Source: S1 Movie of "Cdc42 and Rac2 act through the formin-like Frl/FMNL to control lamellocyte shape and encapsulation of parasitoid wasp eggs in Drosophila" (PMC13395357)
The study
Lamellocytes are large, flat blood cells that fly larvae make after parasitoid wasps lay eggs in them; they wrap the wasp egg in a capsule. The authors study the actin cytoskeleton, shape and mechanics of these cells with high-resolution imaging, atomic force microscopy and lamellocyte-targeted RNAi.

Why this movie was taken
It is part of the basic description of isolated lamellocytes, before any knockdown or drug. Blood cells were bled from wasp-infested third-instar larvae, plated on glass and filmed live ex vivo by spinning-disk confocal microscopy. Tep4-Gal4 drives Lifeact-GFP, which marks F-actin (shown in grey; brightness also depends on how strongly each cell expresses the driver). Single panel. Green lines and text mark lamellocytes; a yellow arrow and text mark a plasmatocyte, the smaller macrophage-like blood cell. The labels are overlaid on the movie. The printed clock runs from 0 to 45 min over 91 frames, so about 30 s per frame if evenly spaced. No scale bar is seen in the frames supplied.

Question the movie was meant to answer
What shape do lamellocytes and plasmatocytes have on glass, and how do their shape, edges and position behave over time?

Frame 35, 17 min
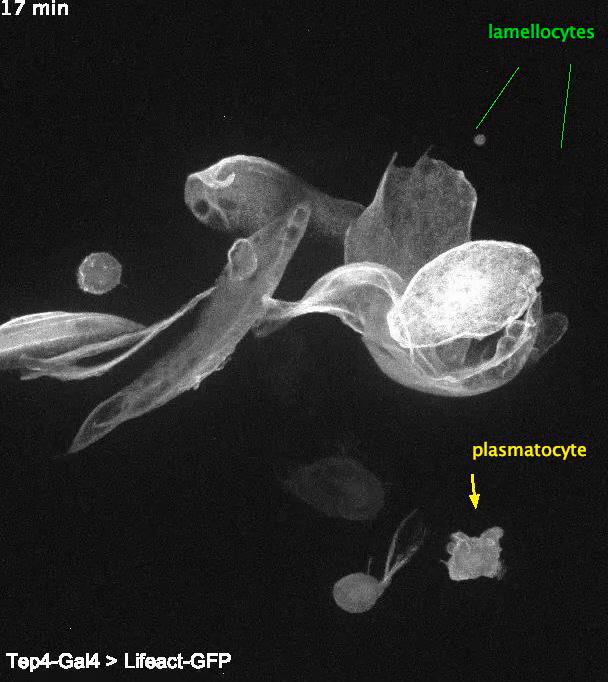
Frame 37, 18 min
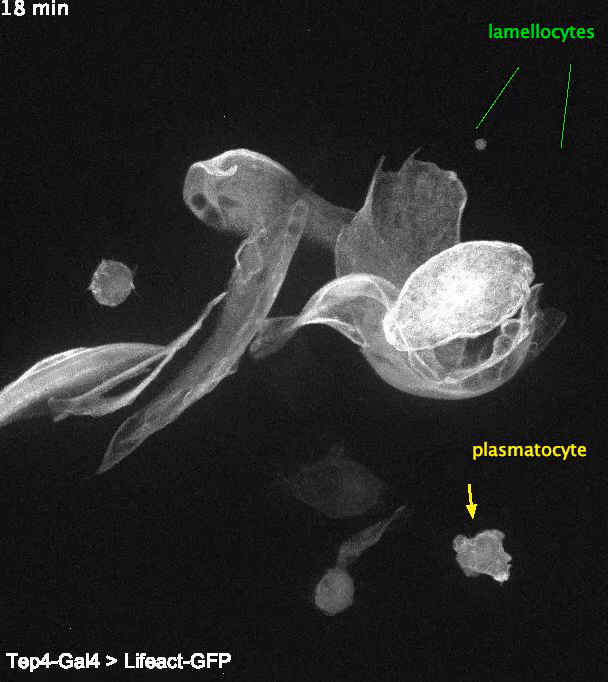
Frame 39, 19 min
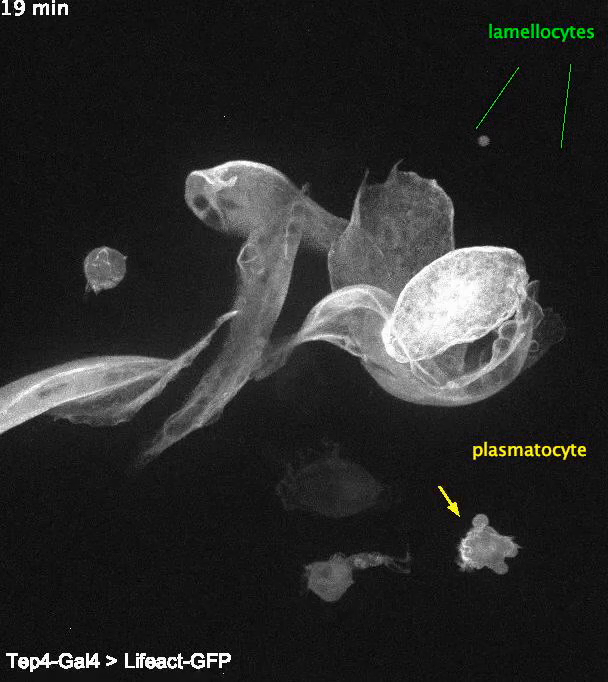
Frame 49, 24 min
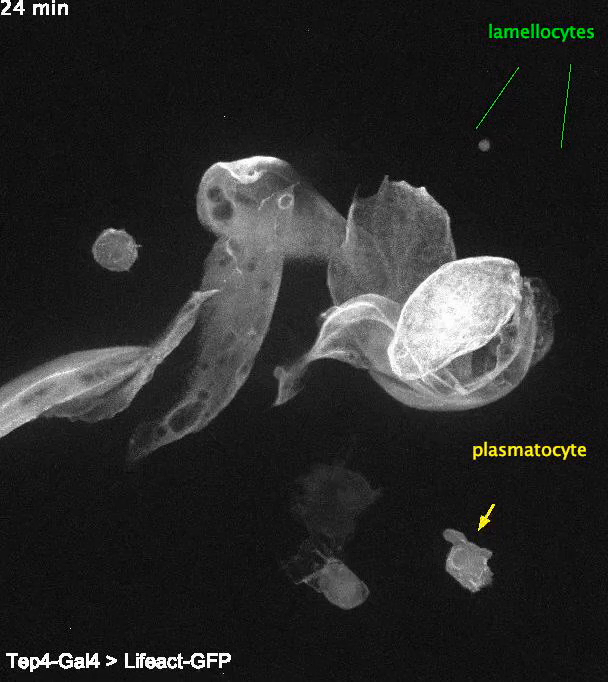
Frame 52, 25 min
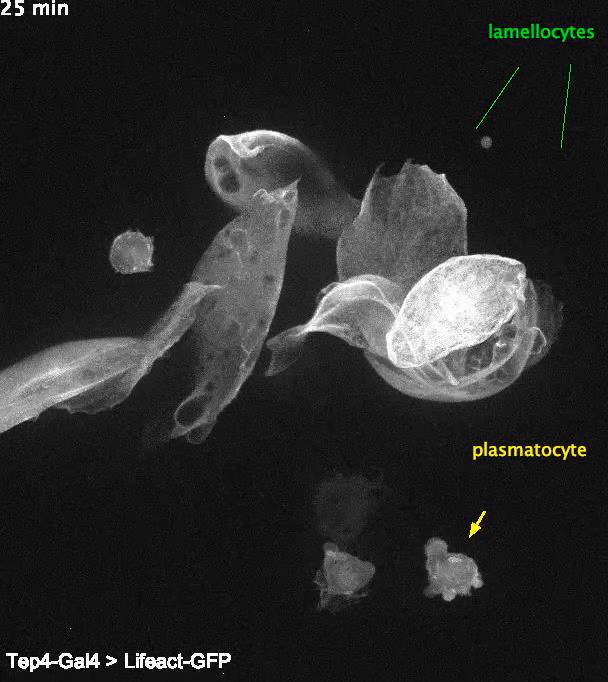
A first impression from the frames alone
One lamellocyte repeatedly makes transient Lifeact-rich rings that turn polygonal and vanish. Seen: a bright-edged disc is present on the margin by frames 34-35 and becomes angular by 37-39. A small sharp ring appears near the upper corner at 47-49, a polygonal loop lies mid-cell at 57-58 and is gone by 62, and another ring appears at 67. The notes explain each one separately as a curl or crease. The recurrence on one cell, with closed outlines lasting a few minutes, also resembles circular dorsal ruffles, macropinocytic cups or actin assembly on vesicles. Inference: at least some may be active actin structures. This would be notable because the notes treat most lamellocyte changes as passive, and F-actin rings in this study are described for cells lacking capping protein A.

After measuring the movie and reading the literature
Actin rings flicker on a flat blood cell
One of six flat immune blood cells looked at in this movie forms four closed actin-bright rings in about 20 minutes, one of which brightens twice; the authors already report such ruffles and ringed vesicles in this cell type, though not for this movie, and whether these rings are actin assembly or folded membrane is untested.

The tests that would settle the cause are missing: no membrane marker, depth series, fluid tracer or actin inhibitor exists for this cell. What follows separates what is seen from what is inferred.

Lamellocytes wrap wasp eggs, and this movie was made to show how stiff they look on glass. One of six lamellocytes examined, a spindle-shaped cell, makes four closed Lifeact-bright outlines between frames 28 and 71, about 21 minutes. The other five showed no comparable ring in 13 sampled frames.

The four differ. The first begins as a ruffle on the free edge, folds over, closes by frames 33-34 and shrinks. The second is a sharp ring round an existing dark-centred body; its rim rises from 1.01 to 1.36 times cell level by frame 48, then merges with other bright material rather than vanishing. The third forms mid-cell from a wavy line and brightens twice, to 1.35 at frame 57 and 1.34 at frame 68, with 1.08-1.11 at frames 63-66. The fourth is a weak rim at frame 67. Of 23 fixed positions, only the three beside the third ring exceeded 1.25.

The best explanation is ordinary ruffling, with actin on or beside vesicles, as a cell begins to spread. The third ring survives small changes of position, and does not follow the cell's width or brightness. In S4, a lamellocyte without knockdown has wavy lines in face view and upright projections in side view. Against this, the cell is unfolding, it is the only one of six with rings, and a wider search round the third ring never falls below 1.18 between pulses. Doubled membrane cannot be excluded, and uptake is not shown: no new vesicle was traced to any of the four rings.

The source paper largely anticipates this. It reports circular ruffles and vesicles with ring-like F-actin in spreading lamellocytes without knockdown (S3, S4, Fig 1E), and limits intense wild-type ruffling to initial spreading. Rings come and go in S3. The first reader's premise that rings belong to capping protein loss is therefore wrong; ruffles are only denser there. Figures 4 and 5 do not show this experiment. Not found in the passages read: rings in S1, their lifetimes, or repeated brightening. Repeated actin flashes on phagosomes and transient coats on macropinosomes are known in mammalian cells.

The value is modest: a lamellocyte with a stable outline on glass can still have a changing surface. Periodic actin flashing would rest on one ring, two pulses and one cell.

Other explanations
(a) Passive curl or crease with doubled cortex: about 25% as the cause of all four rings. For: edge curl at f27-31; ring 1 interior at or above cell level at f33-37; only this unfolding cell of six shows rings. Against: full-circumference flash on a dark body (ring 2); ring 3 not related to cell width. The width test is a crude tilt proxy on one cell.

(b) Focus or tilt: about 15% for ring 4, 10% for ring 3. For: cell tilts and neighbours overlap. Against: other in-cell points stay at or below 1.2.

(c) Ruffles sealing into macropinosomes: about 30% for at least one ring. For: ring 1 closes and shrinks. Against: dark bodies pre-exist and no new vesicle was traced to a ring (0 of 4).

(d) Repeated actin flashes on one vesicle: about 20%. For: ring 3 brightens twice; rings 2 and 4 surround dark bodies. Against: ring 3's interior is near cell level (0.94-1.04), so no vesicle is shown; 0 of 2 dark bodies scored showed two clear flashes.

(e) Noise, splice or saturation: under 2%.

(f) Lifeact overexpression: untested for S1. Phalloidin shows ruffles in fixed Cpa-depleted cells.

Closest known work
Nearest: PMC13395357 (source; passages and Figs 1-5 opened). Same: lamellocytes, Tep4>Lifeact-GFP, circular ruffles and ring-like F-actin on vesicles without knockdown. Differs: hopTum-l cells on ConA over hours. Left as new: rings in 1 of 6 lamellocytes in S1, timing of 4 events, one double brightening.

PMC2920849 (passages opened): repeated actin flashes on Cryptococcus phagosomes in macrophages. Differs: mammalian, cargo and vesicle known.

PMC8590015 (passages opened): transient Lifeact coat on new macropinosomes in RPE1 cells. Differs: membrane markers, mammalian.

PMC5481797 (passages opened): circular dorsal ruffles expand, contract and collapse. Ring 1 is similar but starts at the edge.

PMC7349765 (passages opened): venom-induced actin aggregates in fly plasmatocytes; fixed, not lamellocyte rings.

PMC8355319 (abstract only): macropinosomes from colliding ruffles.

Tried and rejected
- Ring-minus-lumen score as a general test: dark bodies score without a bright rim; replaced by rim/cell brightness with a grid control.
- Outline trace of ring 1 after f39: fit jumps to other edges.
- One mechanism for all rings: rejected; edge ruffle, coat round a dark body, and mid-cell loop differ.
- Wide fixed search round ring 3: came out weaker, staying at 1.18-1.28 between pulses; claim narrowed to double brightening.
- Rings in the other five lamellocytes: none comparable in 13 sampled frames.
- Lower-tip oval (f43-78): long-lived dark compartment, not counted.
- S7 drug movie: rings not scored, so no actin-drug test.
- S3 one-minute series in a check: displayed too bright to count rings; a check used instead.
- Searches found no closer paper than the source.

